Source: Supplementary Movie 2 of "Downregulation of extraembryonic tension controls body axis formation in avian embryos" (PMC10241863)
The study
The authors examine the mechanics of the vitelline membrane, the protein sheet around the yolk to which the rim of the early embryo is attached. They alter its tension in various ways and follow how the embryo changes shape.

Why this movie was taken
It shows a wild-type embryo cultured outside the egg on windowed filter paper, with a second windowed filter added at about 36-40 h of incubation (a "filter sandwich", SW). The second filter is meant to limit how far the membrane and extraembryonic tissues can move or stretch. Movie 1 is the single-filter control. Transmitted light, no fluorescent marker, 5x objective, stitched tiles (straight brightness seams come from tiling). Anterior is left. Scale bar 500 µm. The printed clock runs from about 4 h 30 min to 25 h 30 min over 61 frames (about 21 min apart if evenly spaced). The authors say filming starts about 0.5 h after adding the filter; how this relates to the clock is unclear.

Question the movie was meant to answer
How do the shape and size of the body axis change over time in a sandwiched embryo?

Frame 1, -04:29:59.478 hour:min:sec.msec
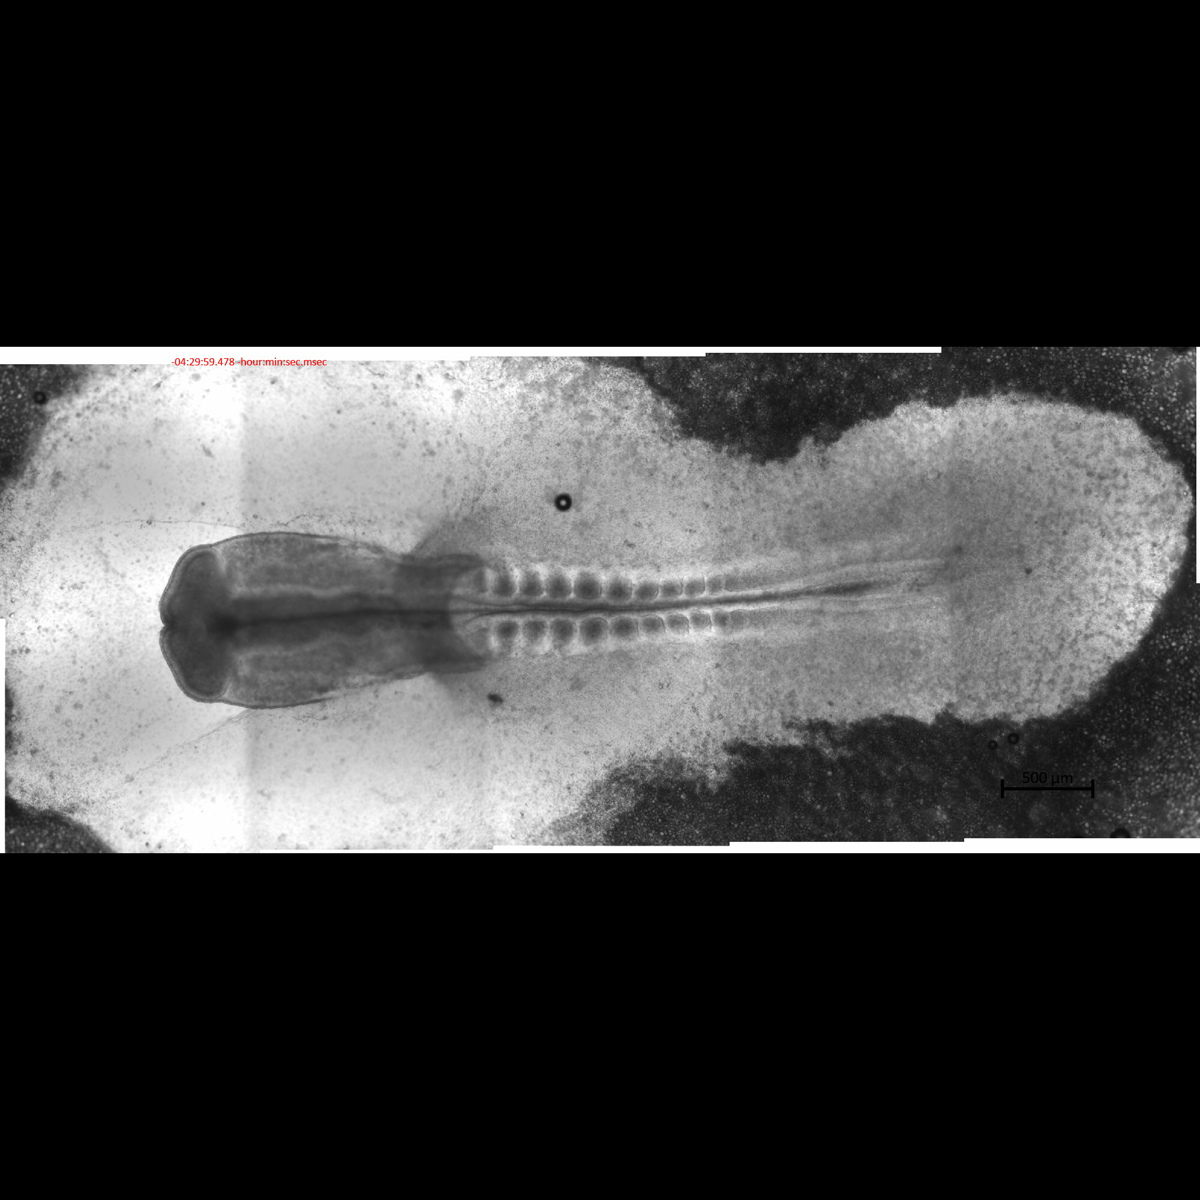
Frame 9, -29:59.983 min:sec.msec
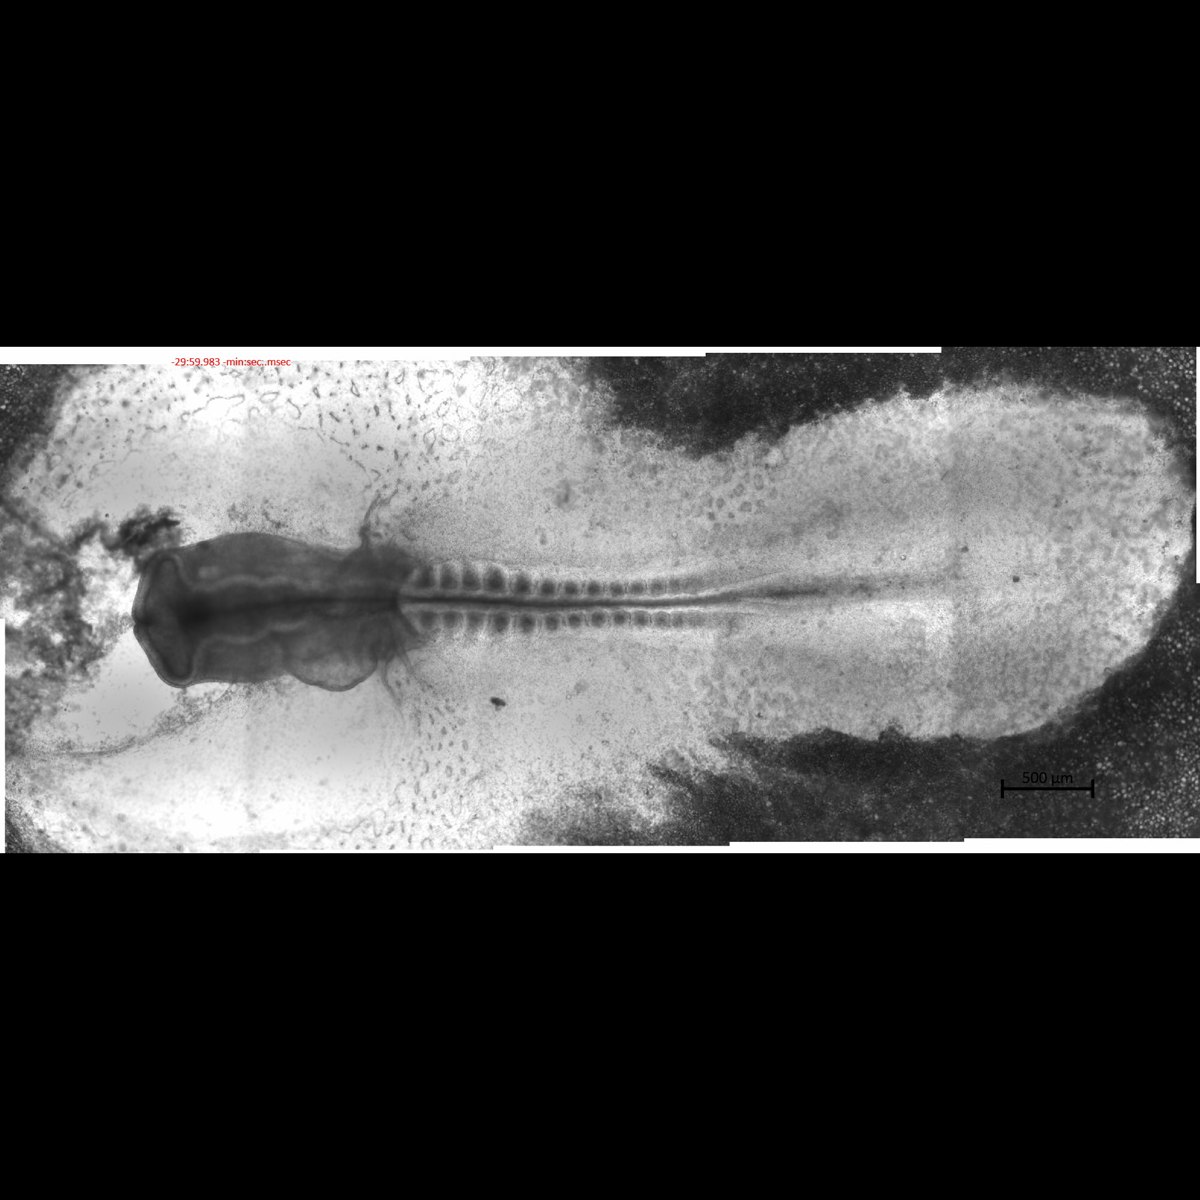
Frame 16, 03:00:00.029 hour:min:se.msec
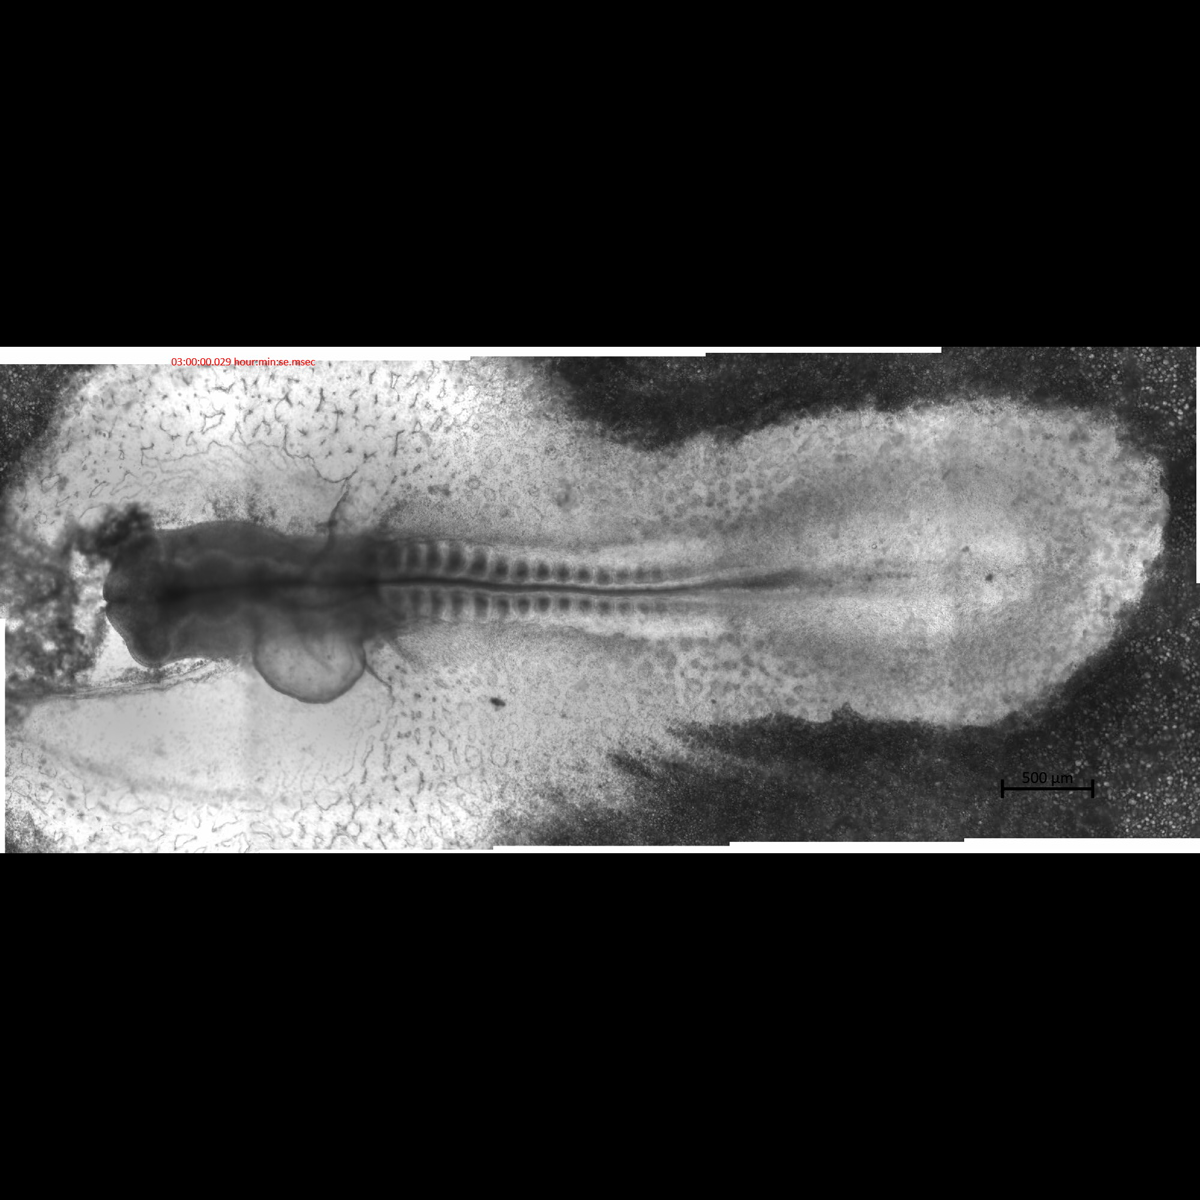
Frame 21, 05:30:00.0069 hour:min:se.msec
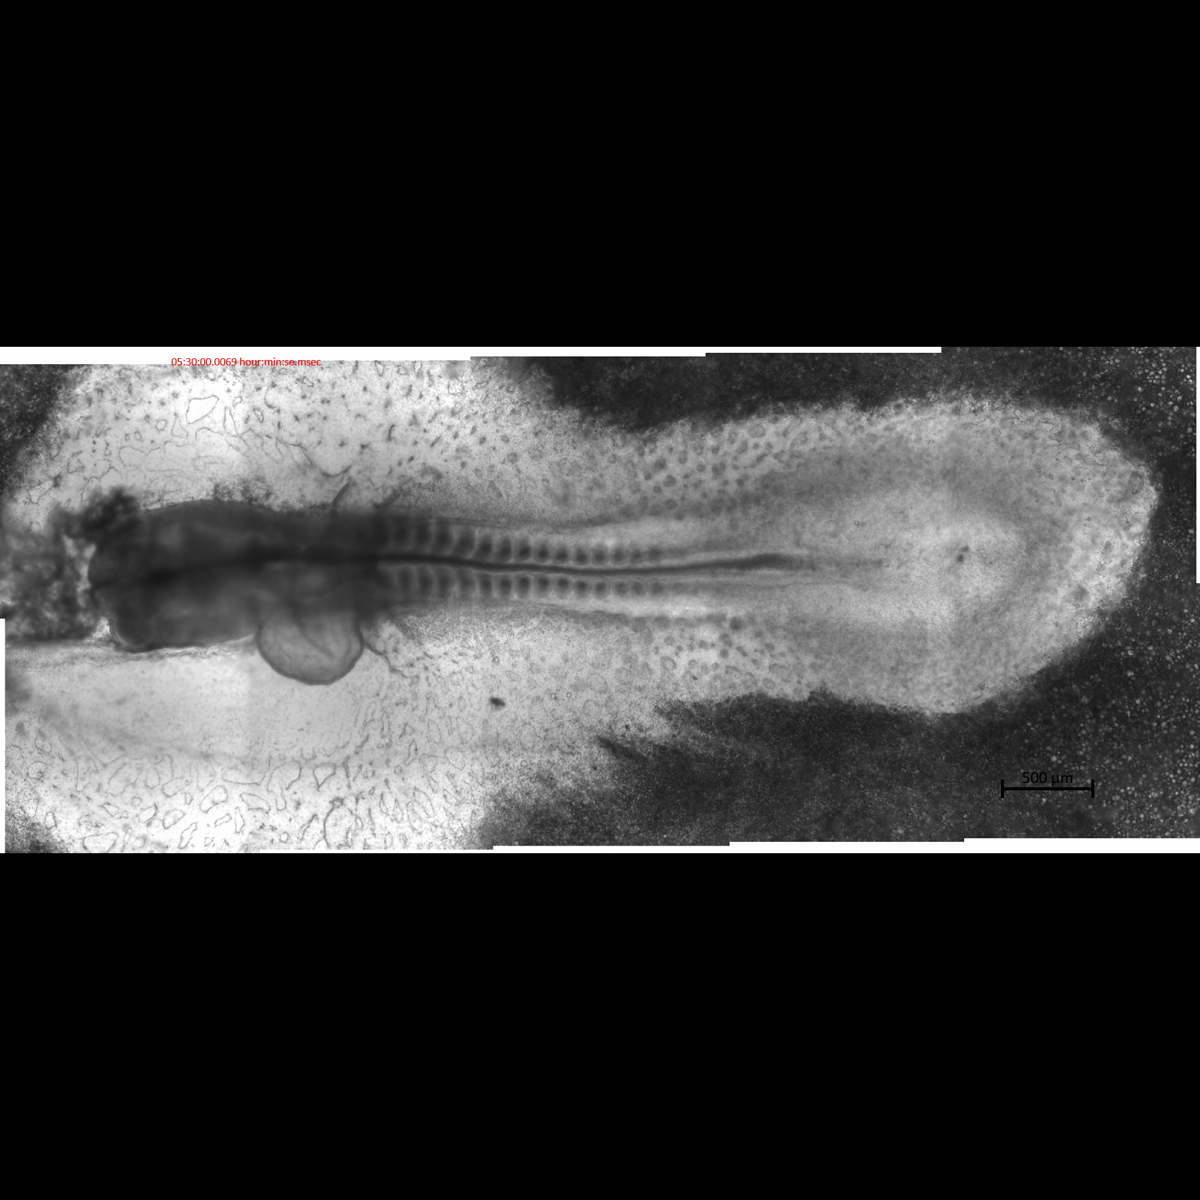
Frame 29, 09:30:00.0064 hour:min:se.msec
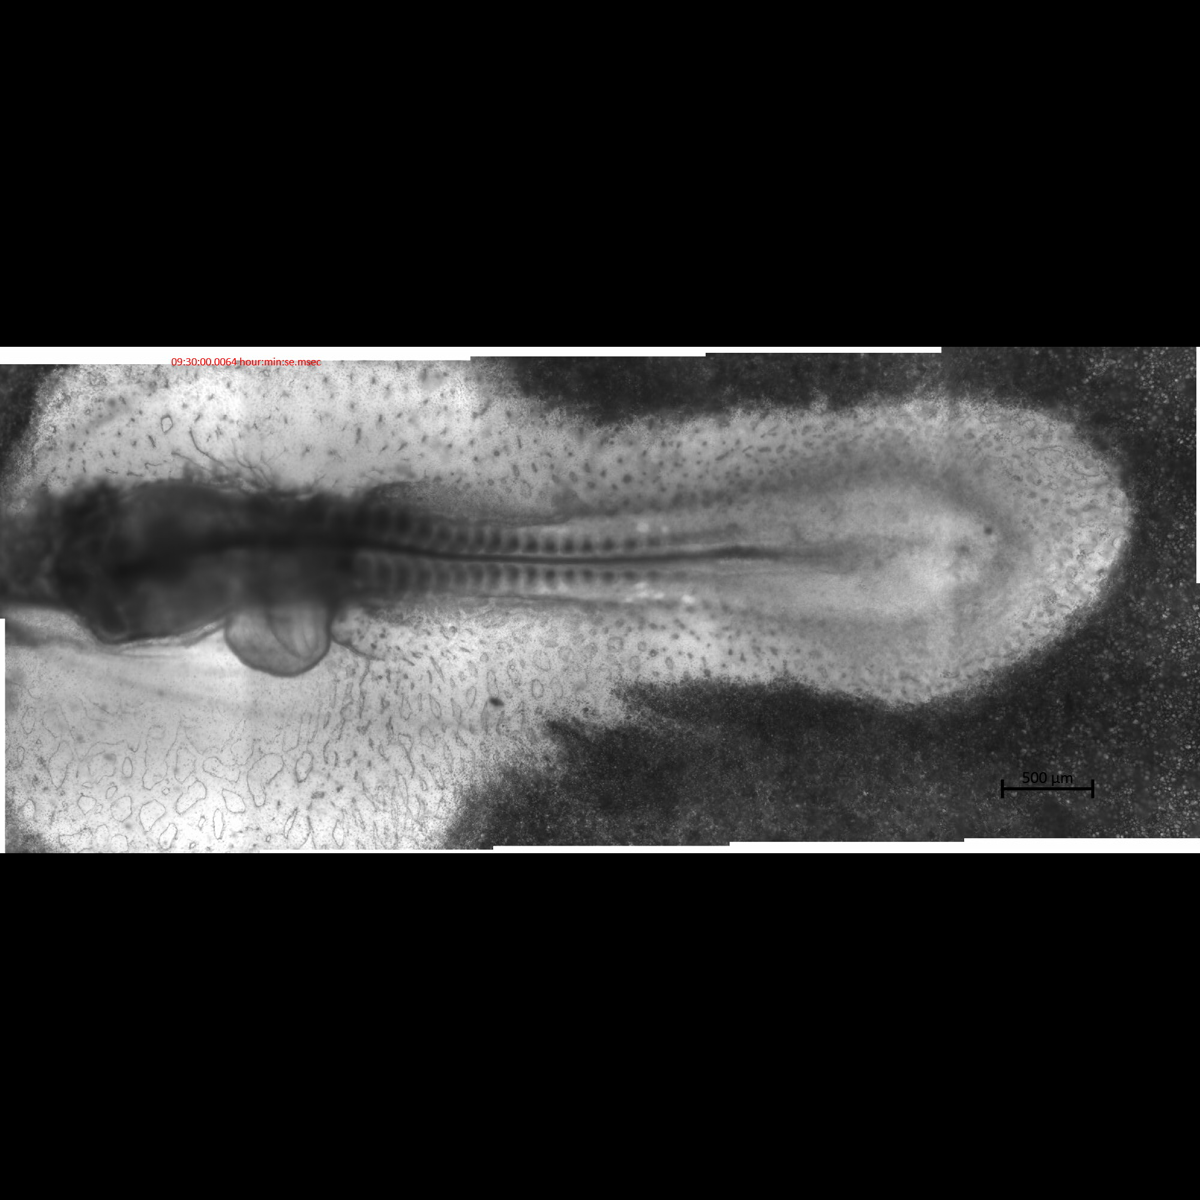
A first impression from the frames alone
The axis lengthens by sending the trunk forward while its tail end stays nearly fixed. Rear tissue extends strongly (about 1.1 to 2.5 mm behind the first frame's youngest somite over the whole movie), yet up to about 17.5 h the tail end does not advance tailward; the somites slide forward instead. In the control, rear tissue moves tailward. Inference: posterior growth still generates extension, but its direction depends on which end yields. With the rear held, the force may be spent compacting the front. This would separate tissue growth from visible elongation and predicts that a length measurement alone would miss it. Forward pull from the front or surrounding tissue fits the same movement.

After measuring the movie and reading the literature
Embryo and surrounding sheet slide forward, tail stays
In this one clamped chick embryo the trunk moves about 1.2 mm headward over 15 hours while the tail region barely moves, but the tissue beside it moves too, a tear appeared in front of the head just beforehand, and another clamped embryo lengthened towards both ends, so the movie does not show that the clamp redirects growth.

The causal tests (growth block, cuts, membrane beads) cannot be done on movies, and the one comparison available speaks against the idea that the sandwich holds the rear. The movement itself is real.

Two specks hold still, so the dish frame is sound. Optical flow, checked on imposed shifts, shows somites and front presomitic mesoderm moving 0.9-1.3 mm headward over frames 1-31, but midline tissue from the caudal zone backward only 0.1-0.2 mm. The rear border of the area pellucida creeps headward about 0.3 mm. Tissue just behind the somites doubles in length while the somite block shortens by a third. Frames are 30 minutes apart, so this is 15 hours.

The axis does not move alone. At trunk level, tissue about 1.1 mm to either side travels 57-79% as far; further forward one flank moves more than the midline, and on the lower side even rear flank tissue moves 0.75-0.97 mm. Also, the tissue in front of the head breaks up: frame 1 is smooth, frame 2 has ragged material, and by frame 3 a gap is clear. The trunk is still from frame 1 to 2, jumps 25 pixels from 2 to 3, then slows over about seven hours before a steadier second phase. With one earlier time step, settling of the filter fits as well as the tear.

In the other movies the trunk slides headward in both, so in 3 of 3 embryos. The still tail is seen in 1 of 3, and in 1 of 2 sandwiched embryos. The control, noisily tracked, moves its midline somites up to 0.34 mm headward and its rear tailward. Sandwiched Movie 3, before visible rupture, moves somites about 0.53 mm headward and rear midline 0.1-0.35 mm tailward. It also begins fast with no tear in view, which counts against a tear as the sole cause. A front segment shortens in the control too, so compaction is not peculiar to the sandwich.

Pushing from behind keeps some support, since the midline leads many flank rows and tissue ahead is compressed; contraction of a torn front sheet would compress it too. No force was measured.

The paper measures length from a fixed somite to the tail end, so direction is not reported. The nearest other paper opened treats presomitic mesoderm as the engine and shows posterior tissue creeping forward under a probe. What is left as new is a fixed-frame description of three embryos, one nearly one-sided and torn in front: a modest variant of bidirectional extension.

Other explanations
1. First reader's reading: posterior growth pushes the trunk forward because the sandwich holds the rear. About 17%. FOR: extension lies behind the somites; the midline leads its flanks at x=550-850; tissue in front is compressed. AGAINST: of 2 sandwiched embryos only 1 has a still rear; in Movie 3 the rear midline x=930-1080 moves +118 to +349 µm by frame 10. Front compaction is not special to the sandwich: a control segment x=330-500 shortens 876 to 554 µm. Compression is equally expected if the front sheet contracts.

2. Ordinary bidirectional axis extension whose null point differs between embryos. About 25%. FOR: forward trunk motion in 3 of 3; null point near x=775-850 in the control and about 850 in Movie 3. AGAINST: in Movie 2 no sampled midline position moves tailward over 15 h. Overlaps with the favoured explanation.

3. Settling or passive sliding after the second filter. About 6% as sole cause. Fits the decaying first phase in both sandwiched movies; does not fit motion continuing to about frame 42.

4. Stage drift, stitching or focus artefact. About 2%. Fixed specks and differential motion exclude it.

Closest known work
Nearest opened besides the source: PMC11466625 (keyword passages). Same: chick HH10-12, expanding posterior presomitic mesoderm as the engine of elongation; probe compression shortens the axis by about 100 µm and posterior extraembryonic tissue creeps anteriorly. Differs: force is imposed; the model has a rigid anterior boundary (the somites); no forward slide of somites in the passages read.

Source PMC10241863 (opened). Same movies, reduced elongation. Differs: length only, no direction in a fixed frame.

What is left as new: fixed-frame displacement and strain in 3 embryos, with nearly one-sided headward extension in 1, plus an unremarked tear.

Found, not opened (abstracts only): PMC10259510 (tissue force microscopy in chick axis), PMC3212891 (AP probe displacement, elastic moduli), PMC3960272 (proamnion and amnion folding). A search for avian axis cell-movement tracking did not return that work, so prior bidirectional descriptions may exist unread.

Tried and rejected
Small-window somite tracks: slipped by whole somites, discarded. Tail speck as fiducial: meets a fixed spot around frames 20-25 and identity is lost. First flow run gave no output; rerun faster. Stage drift: rejected. 'SW holds the rear' contrast: came out against (Movie 3). Tear-only cause: weakened by Movie 3's early slide. Control flow is noisy: rows at x=400-625 vary from about 0 to -340 µm because bubbles lie over the tissue, and its first rear step (-18.5 px) stands apart from the tailward steps after it and may be a tracking error; control totals are approximate. Movie 3 template checks had low scores early (0.56 for somites in step 1, 0.37 for bubbles), so its first step is uncertain.

